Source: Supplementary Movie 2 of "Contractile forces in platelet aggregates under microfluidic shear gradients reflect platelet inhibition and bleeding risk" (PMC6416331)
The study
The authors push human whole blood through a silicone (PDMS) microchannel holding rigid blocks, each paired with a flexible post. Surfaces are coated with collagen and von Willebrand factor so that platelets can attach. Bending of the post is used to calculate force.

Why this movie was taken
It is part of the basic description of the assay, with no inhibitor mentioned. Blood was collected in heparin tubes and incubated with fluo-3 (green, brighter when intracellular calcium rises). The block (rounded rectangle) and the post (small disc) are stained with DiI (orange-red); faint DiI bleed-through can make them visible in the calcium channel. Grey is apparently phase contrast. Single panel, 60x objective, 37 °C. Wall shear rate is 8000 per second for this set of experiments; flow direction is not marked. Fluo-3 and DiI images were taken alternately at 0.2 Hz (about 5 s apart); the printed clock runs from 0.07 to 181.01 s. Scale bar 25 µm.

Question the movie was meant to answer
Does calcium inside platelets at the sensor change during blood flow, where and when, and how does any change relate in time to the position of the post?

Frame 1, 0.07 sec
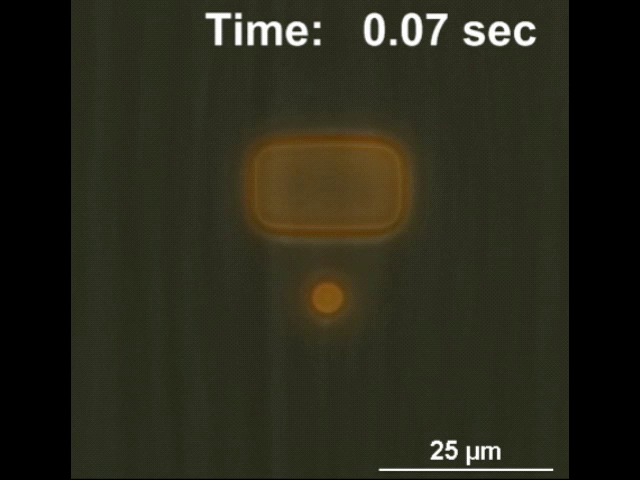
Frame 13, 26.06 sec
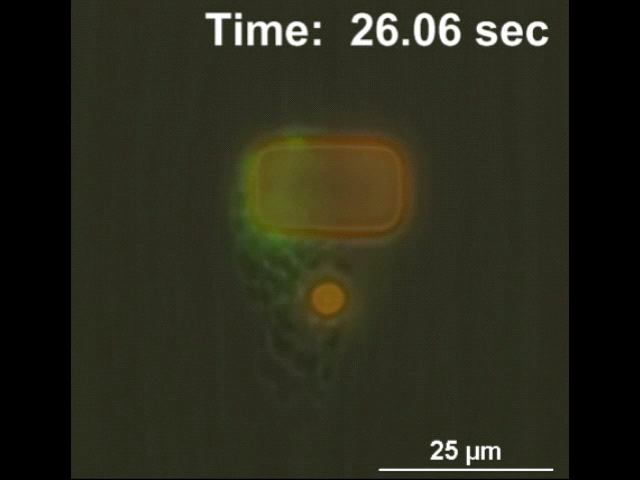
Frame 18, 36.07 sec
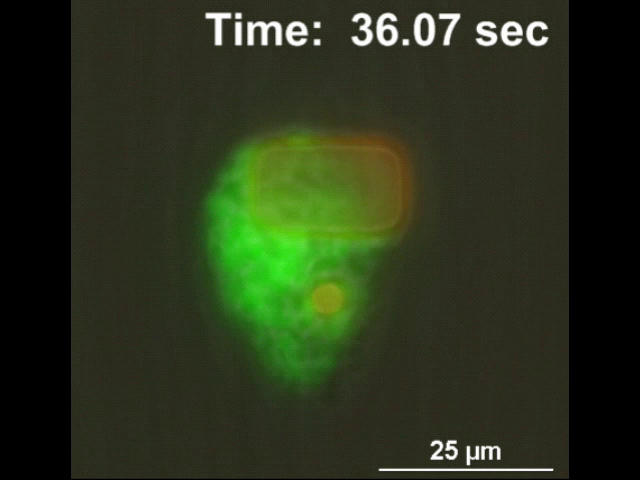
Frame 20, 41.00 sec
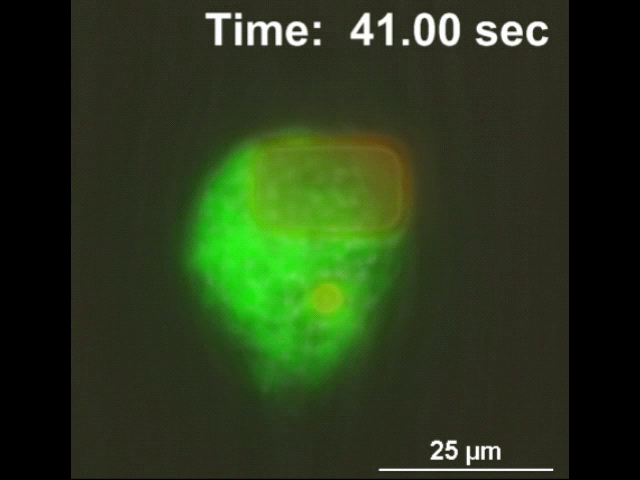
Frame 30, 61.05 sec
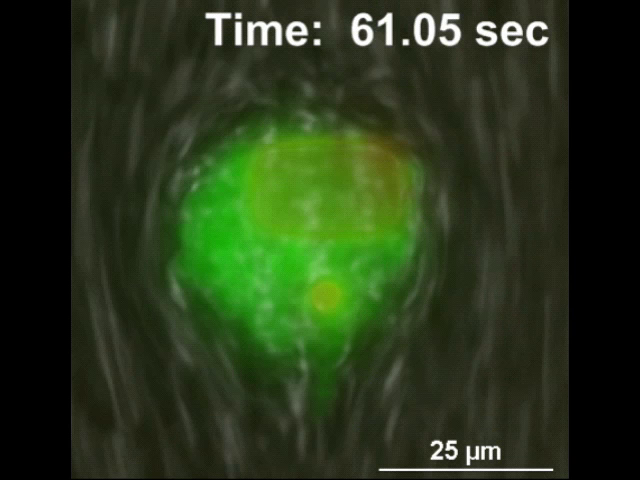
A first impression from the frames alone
Calcium activation sweeps downstream through platelets that were already in place. Seen: at 26 s the tail is populated but dim. At 31 s the block-side platelets are bright with a fairly clear border to the dim tail. By 36 s the tail is bright and not longer. The signal covers about 15 µm in about one 5 s interval. Known: small agonists diffuse that distance in well under a few seconds, and flow is faster still. Inference: a spread taking seconds suggests cell-to-cell relay (release, delay, response) or a slow threshold, rather than simple agonist transport. It could also be a set of independent delays ordered by age of contact.

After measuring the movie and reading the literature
A clot's dim tail brightens within seconds
In the one filmed clot, the tail behind a tiny block was occupied but almost dark and then glowed with calcium dye within about ten seconds, slightly after the part beside the block, but the images are too sparse to show a signal passing between cells or that the same cells stayed in place.

Platelets collect behind a rigid block and trail past a flexible post. Did calcium sweep down that tail through cells already there?

The decisive test did not support it. Cell-sized tail patches were re-found in 16 of 60 cases from 26 to 31 s, but in 4 of 59 from 31 to 36 s, which is chance, and that is when most of the light appears. The lobe fails the same test in that interval, so this does not prove replacement either. Cell identity is unknown.

What is seen, in one aggregate and three distinct images, is this. Of 17 tail bins carrying cell texture at 26 s, all 17 were below a tenth of their early peak, and 10 passed half peak at 36 s. Twelve still carried texture at 36 s. In mid-tail, signal rose about 20-fold for 1.2-fold more texture, so in-focus accumulation is not enough; clipping and halo were checked. Light from cells out of focus is less certain, since such aggregates are several cells deep.

The block side leads by one image: at 31 s, median fractions of peak were 0.50 beside the block, 0.28 in the lobe, 0.12 in the tail. A front is not resolved. The tail has no gradient with distance at 31 s and a weak one at 36 s; the border fades over roughly 8-9 µm to a plateau. The block's right rear lights after the tail, having filled late. The constant tail length is a judgement by eye, because the automatic measure also finds a tail in an empty frame.

Movie 1 has no calcium dye. Its far tail at 5.2 s lag keeps 0-0.12 of patches during early growth and about half later, so both retention and turnover occur in this assay.

The claim that a spread taking seconds suggests relay does not follow: the images bound the lag only from above, and quick agonist transport followed by response latency would look alike (inference). Contact age and partial replacement also fit. No drug or fast imaging tests any of these.

The paper reports the rise before force and ascribes it to adhesion, averages over area, and met a reviewer's worry about accumulation. Loose platelets in a slow zone followed by calcium spikes are known, as is ADP-dependent calcium transmission, through a review; the original could not be opened. What remains new is one coarse example.

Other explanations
1. Replacement: new or already active platelets take over the tail between 31 and 36 s. FOR: patch persistence falls from 16 of 60 to 4 of 59. In Movie 1 at 5.2 s lag, 19-27 µm past the block, persistence is 0-0.12 up to 25 s and 0.47-0.50 at 30-39 s, versus 0.39-0.94 at 1 s lag from 20 s on. AGAINST: the lobe fails the same test at 31-36 s; some Movie 1 clusters stay recognisable over ~4 s. Main cause ~0.2.
2. Independent delays by age of contact. FOR: the right side, occupied late, lights late. AGAINST: no clear gradient within the tail at 31 s, though sampling is coarse. ~0.2, overlapping with the best explanation.
3. Cell-to-cell relay. FOR: block side ahead at 31 s; weak distance trend at 36 s. AGAINST: no onset times; no gradient at 31 s; the lag may be anything from about 0 to 5 s, which latency alone could fill. ~0.1.
4. Glow, thickening out of focus, or clipping. FOR: widefield, deep aggregate. AGAINST: no clipping; tail above halo on other sides; ~20-fold signal for 1.2-fold texture. Main cause ~0.1.
5. Bright cells sliding from lobe to tail. AGAINST: Movie 1 median drift is zero or slightly inward after 20 s, and at most +0.5 µm/s at 10-20 s, with few tracks in the far tail. ~0.05.

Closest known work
Nearest opened: PMC6763557, review (passages): after steep shear acceleration platelets form loose, little-activated aggregates in the slow zone downstream, with localised calcium spikes stabilising them (describing Nesbitt 2009). Same: low-activation platelets parked behind an obstacle, then calcium. Different: no timing of spread. Left as new: only the occupied-dim-then-bright sequence in one aggregate here.
PMC8437093, review (opened): reports, citing Nesbitt 2003, intercellular calcium transmission in adhesion assays with an ADP-dependent part; calls gap-junction calcium waves in a thrombus speculation. Different: no block and tail.
PMC2172771, Nesbitt 2003, 'Intercellular calcium communication regulates platelet aggregation and thrombus growth': likely the closest original; tried, could not be opened, so known only through PMC8437093.
PMC5459805, Agbani 2017 (opened in passages): ballooning synchronised within aggregates after peak calcium, dependent on thrombin, not connexins or P2Y receptors. Different process and no flow tail described in the passages read.
PMC6416331, source paper (opened).

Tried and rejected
Repeated frames: present, so only three images carry the claim. Clipping: rejected. Halo from the lobe: too small on other sides. Downstream sliding: not supported. Automatic tail length: unreliable, as it returns 20.1 µm in an empty frame and reaches the mask edge from 46 s. Whole-patch shift search: peaks often at the search edge, so not used for displacement. Whole-patch lobe correlation: near zero at 26-31 s (-0.06) and 0.11 at 31-36 s, so loss of correlation does not prove replacement. Cell-size patch test: added; works in Movie 1 and in the lobe at 36-46 s, but fails in the lobe at 31-36 s and on the block side at 36-41 s (0 of 32), so a negative is not proof. My first report took loss of correlation and tail length too firmly; both are narrowed here.

